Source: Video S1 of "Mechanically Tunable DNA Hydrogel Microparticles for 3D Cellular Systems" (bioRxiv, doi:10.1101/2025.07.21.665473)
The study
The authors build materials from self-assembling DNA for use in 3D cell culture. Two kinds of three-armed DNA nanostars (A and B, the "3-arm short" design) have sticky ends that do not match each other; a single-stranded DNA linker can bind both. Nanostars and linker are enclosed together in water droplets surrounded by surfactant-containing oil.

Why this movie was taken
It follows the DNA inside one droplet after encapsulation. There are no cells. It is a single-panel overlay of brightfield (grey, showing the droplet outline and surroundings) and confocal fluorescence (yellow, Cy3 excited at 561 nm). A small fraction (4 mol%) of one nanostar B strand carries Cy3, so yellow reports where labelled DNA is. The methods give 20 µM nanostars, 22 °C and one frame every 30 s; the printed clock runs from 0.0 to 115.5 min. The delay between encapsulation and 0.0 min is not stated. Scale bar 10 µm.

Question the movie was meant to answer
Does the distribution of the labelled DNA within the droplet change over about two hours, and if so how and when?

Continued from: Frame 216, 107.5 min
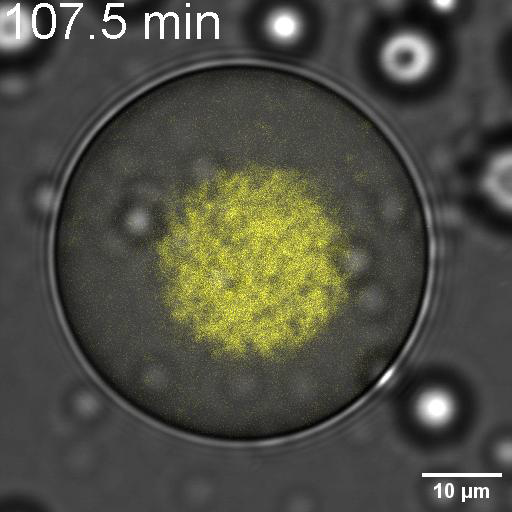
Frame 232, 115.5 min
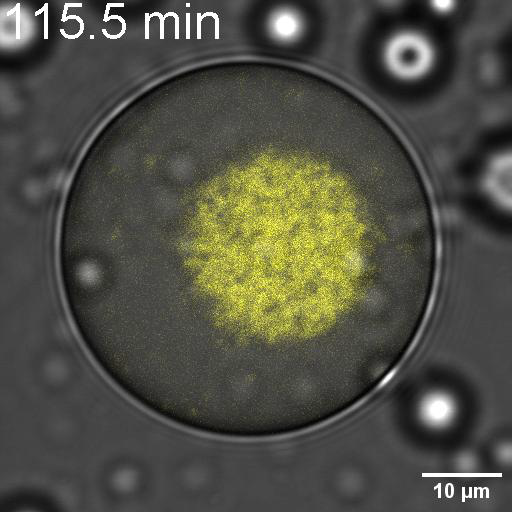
The DNA network stays compact and returns to right of centre in the droplet, without measurable contraction. The Cy3-rich body remains about 23 µm across in a 47 µm droplet. Its outline has moved about 2 µm right by 109.0 min, then more gradually up, totalling about 1.5 µm, leaving rims near 16 µm on the left and 9 µm on the right. By 110 min the section again shows the strand pattern seen at 107.0 min. This repeats the recovery after 86.0 min, so the gel has probably rolled back to a preferred orientation, perhaps because a dense, off-centre body settles there. The returning pattern fits connected, slowly relaxing strands.

Over the movie, nearly uniform DNA became patchy within minutes, then contracted quickly at first and ever more slowly. If depth followed width, the body would now fill about one-eighth of the droplet. Its Cy3 has brightened only about 3.5-fold, however, and such packing should give nearly eightfold if nearly all labelled DNA were inside and display scale proportional. The section may cut the body away from its widest level, or bleaching and self-quenching may dim it, so the true volume is uncertain. Linker bridging probably drove contraction until crowding resisted it, leaving a porous gel, although very slow creep remains possible. Faint Cy3 specks outside suggest that some DNA is still unincorporated.

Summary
DNA nanostars A and B cannot pair directly, so the linker must bridge them. With three arms per star, these bridges can branch into a network. At 0.0 min Cy3-labelled DNA filled the 47 µm droplet almost evenly. By about 3–5 min it was slightly patchy, and by 9.5 min clearly mottled and withdrawing from the oil interface. The patches then behaved as one connected body that shrank inward and brightened, from about 41.5 µm wide at 9.5 min to 37 µm at 19.5 min, 27.5–28 µm at 57.5 min, 24.5 µm at 89.0 min and 23 µm at 115.5 min. Its internal strands drew together at much the same rate as its outline, so the whole mesh contracted. Contraction slowed from about 0.5 µm per minute before 17 min to 0.3 around 30 min, 0.1 around 60–85 min and 0.07 around 90–104 min, then was not measurable. The droplet kept its size, so the network expelled solution into a DNA-poor surround. Linker bonding probably drove this, while crowding and slow drainage increasingly opposed it. The body stayed ragged and porous, and survived jolts without visible tearing, as a cohesive, slowly relaxing gel would.

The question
Yes: the DNA changes from nearly uniform to one dense, porous body surrounded by DNA-poor solution. Patchiness starts by about 3–5 min, edge withdrawal begins at about 5 min and is clear by 8–9.5 min, about four fifths of the narrowing is complete by 60 min, slow narrowing continues to about 104 min, and little is measurable after that. Frames at 0.0, 9.5, 19.5, 57.5, 89.0, 104.0 and 115.5 min show this. The movie answers clearly whether and when the distribution changes, but only partly how. It follows one droplet in one plane, with an unknown delay before 0.0 min and no linker-free control, so linker dependence, 3D connectivity, true volume and complete arrest are not shown. If depth followed width, the body would end at about one-eighth of droplet volume, but Cy3 brightens only about 3.5-fold where nearly eightfold would then be expected. An off-centre section, bleaching, self-quenching or display scaling could explain the difference.

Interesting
1. The DNA contracts as a single porous network. From about 45 min much of its strand pattern stays recognizable for ten minutes or more, and micrometre-wide gaps and a ragged margin survive to the end. This could mean that demixing is slowed by gelation before it can form a smooth liquid drop. I am confident of the pattern, moderately of the cause. In the study's Video S2, a spot bleached in a released particle of this design stays dark for over 90 s, which also fits a gel. Bleaching recovery at successive ages inside droplets, and varied temperature or linker amount, would test when it sets.

2. At 86.0 and 107.5 min the outline jumps 2–4 µm within the droplet while strands near the middle keep their place, and minutes later both the outline and the earlier strand pattern return. The gel probably rolls with the droplet's contents and rights itself, with its centre out of the focal plane. I am confident that it does not simply slide, but less sure of the roll and its restoring force. Side-on imaging or 3D stacks, with tracer beads, would show whether gravity, flow or a hidden contact restores it.

3. Faint Cy3 specks outside the body, visible in many frames from about 30–40 min and more numerous after 90 min, could be small unincorporated or shed clusters. Confidence is moderate that they are real, and low on their origin, because none can be tracked. Faster imaging, fluorescence correlation spectroscopy, and separate labels on A, B and linker would show what they contain and whether the gel captures them.

